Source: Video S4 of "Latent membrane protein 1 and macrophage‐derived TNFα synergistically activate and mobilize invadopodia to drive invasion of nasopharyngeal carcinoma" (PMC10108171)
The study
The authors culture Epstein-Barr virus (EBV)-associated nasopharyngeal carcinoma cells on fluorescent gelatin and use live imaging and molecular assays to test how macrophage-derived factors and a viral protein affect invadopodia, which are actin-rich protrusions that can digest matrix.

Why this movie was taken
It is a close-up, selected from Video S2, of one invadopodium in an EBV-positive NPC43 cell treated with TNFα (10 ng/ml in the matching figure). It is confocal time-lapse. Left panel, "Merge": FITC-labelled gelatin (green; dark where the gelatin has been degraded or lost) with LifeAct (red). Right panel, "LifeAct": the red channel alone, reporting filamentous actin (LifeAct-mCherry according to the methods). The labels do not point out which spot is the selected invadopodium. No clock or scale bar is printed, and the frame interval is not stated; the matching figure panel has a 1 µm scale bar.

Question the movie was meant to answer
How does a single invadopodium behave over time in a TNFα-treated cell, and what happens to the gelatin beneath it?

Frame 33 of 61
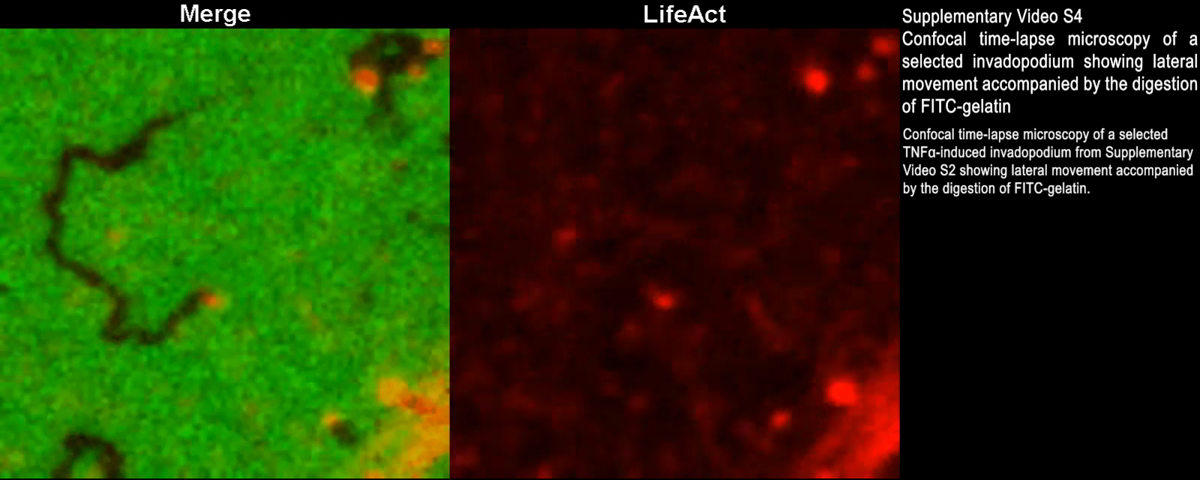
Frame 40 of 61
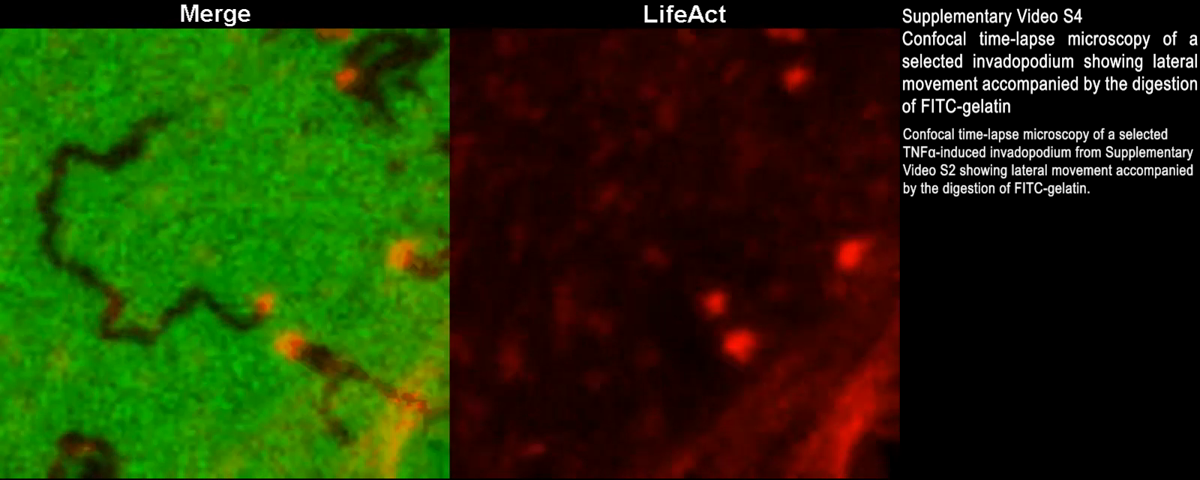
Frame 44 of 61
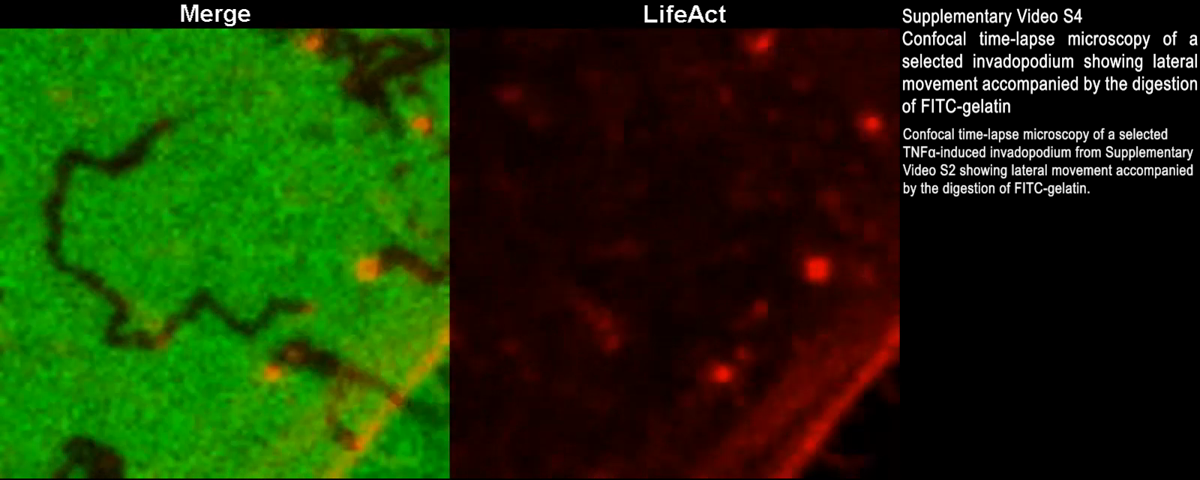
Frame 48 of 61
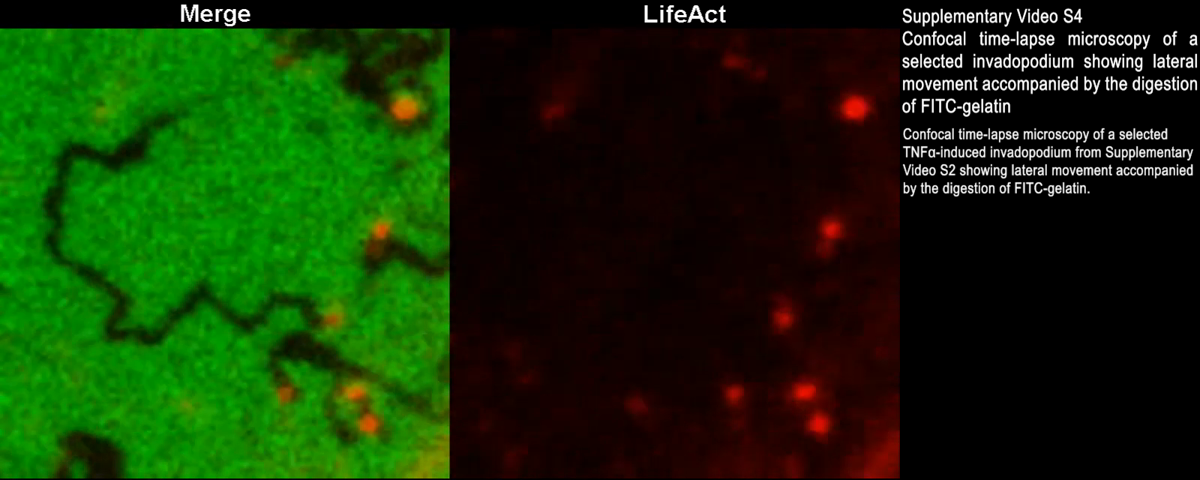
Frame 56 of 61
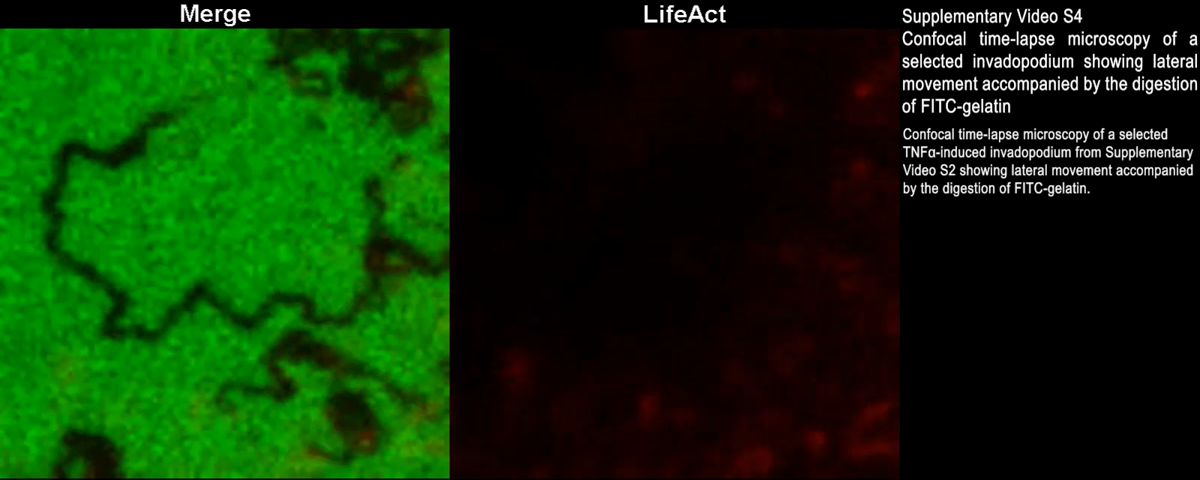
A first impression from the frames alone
Two invadopodia nearly touch, lose actin together and separate, as if by contact inhibition. Seen: both cores are compact and bright at near contact in frame 42. By frame 43 the first has become a diffuse arc and the larger one has shrunk to a small core with a faint extension. A third core nearby stays compact and fairly bright, so focus loss alone fits poorly. In frames 44-48 two cores are again distinct, have separated and continue on different tracks. Inference: the cores may compete for Arp2/3, G-actin, adhesion sites or membrane, so that close approach depletes both. Earlier contact at frames 34-37 instead seemed to end in one core, so the outcome may depend on relative size or on intact gelatin between them. An exchange of identity at frame 43 is possible and would change the reading.

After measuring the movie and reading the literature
Two invadopodia dim together after a near pass
In one event, two wandering invadopodia pass close, dim at the same time and move apart, but close pairs elsewhere in the same recording dimmed together no more often than distant ones to a detectable degree, so contact inhibition is not supported.

The tests that would settle cause, namely imaging at seconds, z-stacks, perturbation and independent recordings, cannot be run here. What follows rests on one encounter in one cell, with Video S5 from the same recording as comparison.

Seen: invadopodia in this TNFα-treated cell are actin spots that crawl sideways and leave dark tracks in gelatin. Core A and larger core B approach from 99 to 46.5 px between frames 37 and 40, are 50 px apart at 42, and reach 76 px by 44. A gap of roughly 20 px remains, so this is a near pass. A falls to 39% of its actin in one step and becomes a diffuse arc; B falls to 75%, then 56%. Both largely recover by frame 46. Nearby core C stays flat, against bleaching or global focus loss. Frames 40-48 hold seven independent images, about 5 min apart.

Tested: does proximity go with joint dimming? A pair test that recovers the known event (0.39, 0.75, 0.95) found both members dimming in 1 of 7 close pair-steps in S4, the event itself, against 5 of 79 distant ones (p=0.41), and in S5 in 22 of 183 against 109 of 1108 (p=0.36). One S5 pair stayed bright at 29-44 px for several images and then separated. A also dimmed and recovered three times with no near neighbour, and one S5 core with neighbours about 65 px away became a similar cloud, without recovering. At closest distance neither A nor B was dim. Pooled A and B actin fell from 332 to 137, unlike a zero-sum exchange.

Against my reading: A's drop is deeper than any of its isolated single steps; deep single-core falls were 2 of 18 close against 1 of 67 distant in S4 (p=0.11) and 41 of 292 against 4 of 50 in S5 (p=0.36); and weak distance correlations appeared (0.24 and 0.20). A modest coupling is not excluded. B turned by about 80 degrees, whereas A kept going right with turns no sharper than elsewhere.

Inferred: coincidence of ordinary fluctuations in two wandering cores, about 65%. Contact inhibition, competition and any other mechanism are untested. Identity exchange is unlikely because the tracks stay separated by undigested gelatin, but about 5 min sampling cannot exclude it.

The source paper reports lateral movement and branching; Figures 1, 2 and 5 show no encounter. The nearest paper opened, PMC10202956, already shows fluctuating podosome cores with correlated neighbours. What is left is a single unexplained near pass of low interest.

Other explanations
1. Local coupling: contact inhibition, competition for actin, Arp2/3 or adhesion sites, or a shared local signal (about 18%). For: joint timing, C unaffected, A's deepest fall, the weak distance trends above. Against: the bright close S5 pair, no excess joint dimming, no dimming at closest distance. A zero-sum pool would let one core gain; pooled signal fell 332 to 137. The mechanism is untested.
2. Brief local lift, membrane deformation or local focus change, with C out of range (about 9%). For: shared timing, diffuse shape. Against: B stays compact. No z-stack, so untestable.
3. Identity exchange, or partial merge and re-splitting between images (about 8%). For: about 5 min sampling; arc and faint extension at f43. Against: short nearest links (A 13 px, B 24 px), and tracks still separated by undigested gelatin at f57. No faster imaging, so not excluded.
4. Global focus, bleaching, drift, duplicate frame: rejected (C flat; gelatin tracks stay put; duplicates fall at 41 and 47). Movie-wide dimming at f48-49 was excluded from the event and from the S4 pair test.

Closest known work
Nearest opened: PMC10202956 (passages). Podosomes in dendritic-cell clusters oscillate in LifeAct intensity; neighbours strongly correlated, distant ones generally not, modelled by G-actin diffusion. Same: actin cores fluctuate and neighbours can change together. Different: clustered podosomes in immune cells, not mobile invadopodia passing. Left as new: only the single near pass with joint dimming in a carcinoma cell.
PMC8130409 (opened, passages): invadosome review; links between neighbouring podosomes; lists a paper on synchrony of first neighbours (not opened).
PMC5765046 (opened, passages): podosome rosettes arising by fission.
PMC4103095 (opened, passages): automated invadopodia tracking and lifetimes; no encounter analysis in passages read.
PMC5062568 (abstract only): coordinated F-actin patterns in podosome clusters.
PMC10108171 (source, opened): mobile, branching invadopodia.
Seven title/abstract searches found no invadopodium contact inhibition; this does not prove absence.

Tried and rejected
Tests needed and not possible here: imaging at seconds with an identity marker, z-stacks, perturbation, independent recordings. Run: pair and single-core tests with distance. The first linker counted double peaks twice; the second still mis-linked B at f42 (0.15). A check with a low brightness weight again gave B 0.19; with a higher weight it gave 0.75, matching the hand measure in a check. I chose that weight because it recovers this known event; pair counts were the same with both weights. With the low weight, deep falls in S4 reached 3 of 18 near against 1 of 67 far (p=0.029), but that extra case is the mis-linked B. Linking elsewhere was not checked by hand. The f34-37 meeting near the bright cell edge was seen, not measured reliably. S2 cores are too small to track; S4 and S5 are crops of it.

